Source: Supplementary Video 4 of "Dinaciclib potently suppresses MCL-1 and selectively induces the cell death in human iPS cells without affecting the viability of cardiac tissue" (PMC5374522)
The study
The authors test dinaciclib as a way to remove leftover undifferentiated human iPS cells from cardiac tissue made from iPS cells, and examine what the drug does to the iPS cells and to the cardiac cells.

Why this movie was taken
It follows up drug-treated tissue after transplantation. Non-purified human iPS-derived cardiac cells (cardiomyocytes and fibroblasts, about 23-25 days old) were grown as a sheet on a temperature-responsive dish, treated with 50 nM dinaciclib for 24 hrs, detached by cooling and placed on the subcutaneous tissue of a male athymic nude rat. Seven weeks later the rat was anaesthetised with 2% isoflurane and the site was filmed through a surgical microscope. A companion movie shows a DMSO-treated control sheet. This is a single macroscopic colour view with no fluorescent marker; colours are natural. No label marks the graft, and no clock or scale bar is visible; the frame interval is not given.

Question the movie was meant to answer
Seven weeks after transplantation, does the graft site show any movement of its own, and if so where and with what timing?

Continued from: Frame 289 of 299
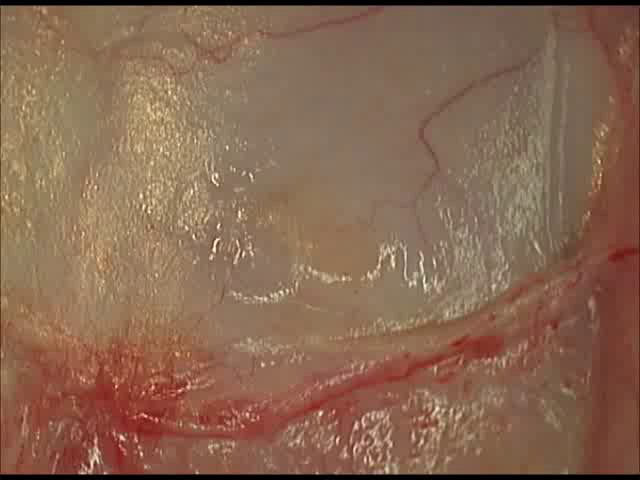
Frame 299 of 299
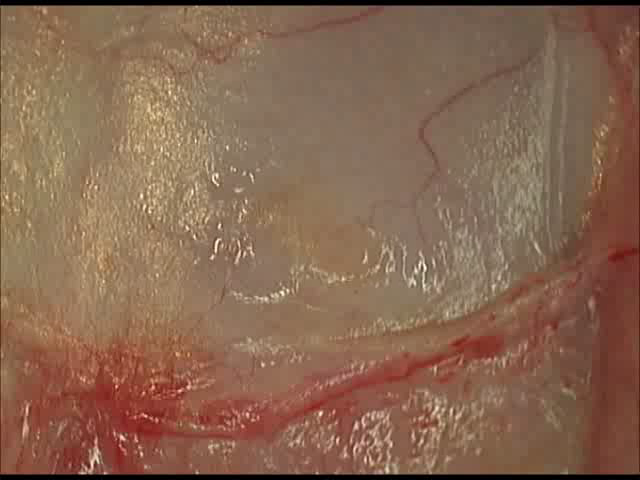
The graft tissue at the yellowish patch begins one more contraction just before the recording ends. The patch's lower border keeps its resting line through about frame 294. A small glint then appears inside it, and by 299 the line has thinned and curved glints stand on the side toward the central vessels, almost as wide open as in earlier beats. This fits an action potential recruiting coupled cardiomyocytes within a few frames; their relaxation is not recorded.

The onset comes 27 frames after the last one, as in the earlier cycles, so the pacemaking is very even across the recording. The main vessels and cut margin are at rest as the border opens, about 15 frames after the last breath-like slide.

Overall, a locally beating graft is the best explanation, probably cardiomyocytes that survived dinaciclib: the border opens every 27 frames and the bed slides every 44, in no fixed order. Beating alone cannot show that residual iPS cells were eliminated.

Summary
The graft probably works as a small autonomous muscle: spontaneously firing cardiomyocytes excite coupled neighbours, which shorten, tug the overlying tissue and relax as calcium is cleared. The movie shows only surface movement, so this mechanism is inferred. The tissue at the yellowish patch repeatedly tilts along its lower border, most visibly toward the central vessels, then returns to the same resting shape. Recording begins with the border open and it closes by about frame 13. Further openings peak near 31, 58, 85, 112, 138, 166, 193, 220, 246 and 273, and a last one is nearly full at 299. They are all alike in size and about 27 frames apart, varying by less than a frame or so. Opening takes about six frames, and recovery about ten.

The host bed has a second rhythm. Vessels, pale tissue and cut margin slide together and return, furthest out near 17, 61, 105, 148, 192, 235 and 281, about every 44 frames, as breathing would do. The field also dims near 22-25 and 286-289; the pale tissue's furrow and the fading margin glints at those times reflect mainly lighting, not contraction. Final relaxation is not recorded.

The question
Largely answered. The site moves on its own, at the lower border of the yellowish patch, every 27 frames. The bed's breath-like movement has a different period and no fixed order with the twitch. The border opens with the bed at rest near 31, 85, 166, 220 and 246; the bed moves with the border closed near 17, 105, 148 and 235; the two coincide near 192. Transmitted breathing is therefore unlikely. No separate rhythm as fast as a rat's pulse was found at the border, whereas host folds in the DMSO companion movie pulse every five to six frames. If both movies run near 30 frames per second, that pulse is about 320 per minute, the bed moves about 41 times per minute and the patch twitches about 67 times. Comparable human iPS-derived sheets in nude rats beat at about 54-58 per minute, independently of a host heart near 300-400 (PMC5371992). The frame rate is assumed. Without a label, the patch is not proven to be graft, and beating does not show that residual iPS cells are gone.

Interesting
First, the twitch spans the patch. Its lower border and the glints on its pale-tissue side move in each cycle, and the side toward the central vessels leads by one or two frames. Excitation may spread from there, or the surfaces may merely differ in when they catch the light. I am fairly sure of the shared rhythm, unsure of the delay. High-speed calcium or voltage imaging, then histology for human nuclei, troponin and connexin 43, would test it.

Second, opening is quicker than recovery, and the spacing is very even. Slow recovery could reflect immature calcium reuptake or passive tissue recoil; even spacing suggests one dominant pacemaker. I am confident of both timings, not of the causes. High-speed video with calcium transients would separate reuptake from recoil, and simultaneous graft and host ECG with respiration would confirm independence.

Third, fine host vessel branches reach close to the moving border. They could help feed the graft, since lasting contraction needs oxygen, but they may only pass over it. The proximity is clear, supply is speculative. Intravenous lectin with human-specific staining would show whether perfused vessels enter the muscle.

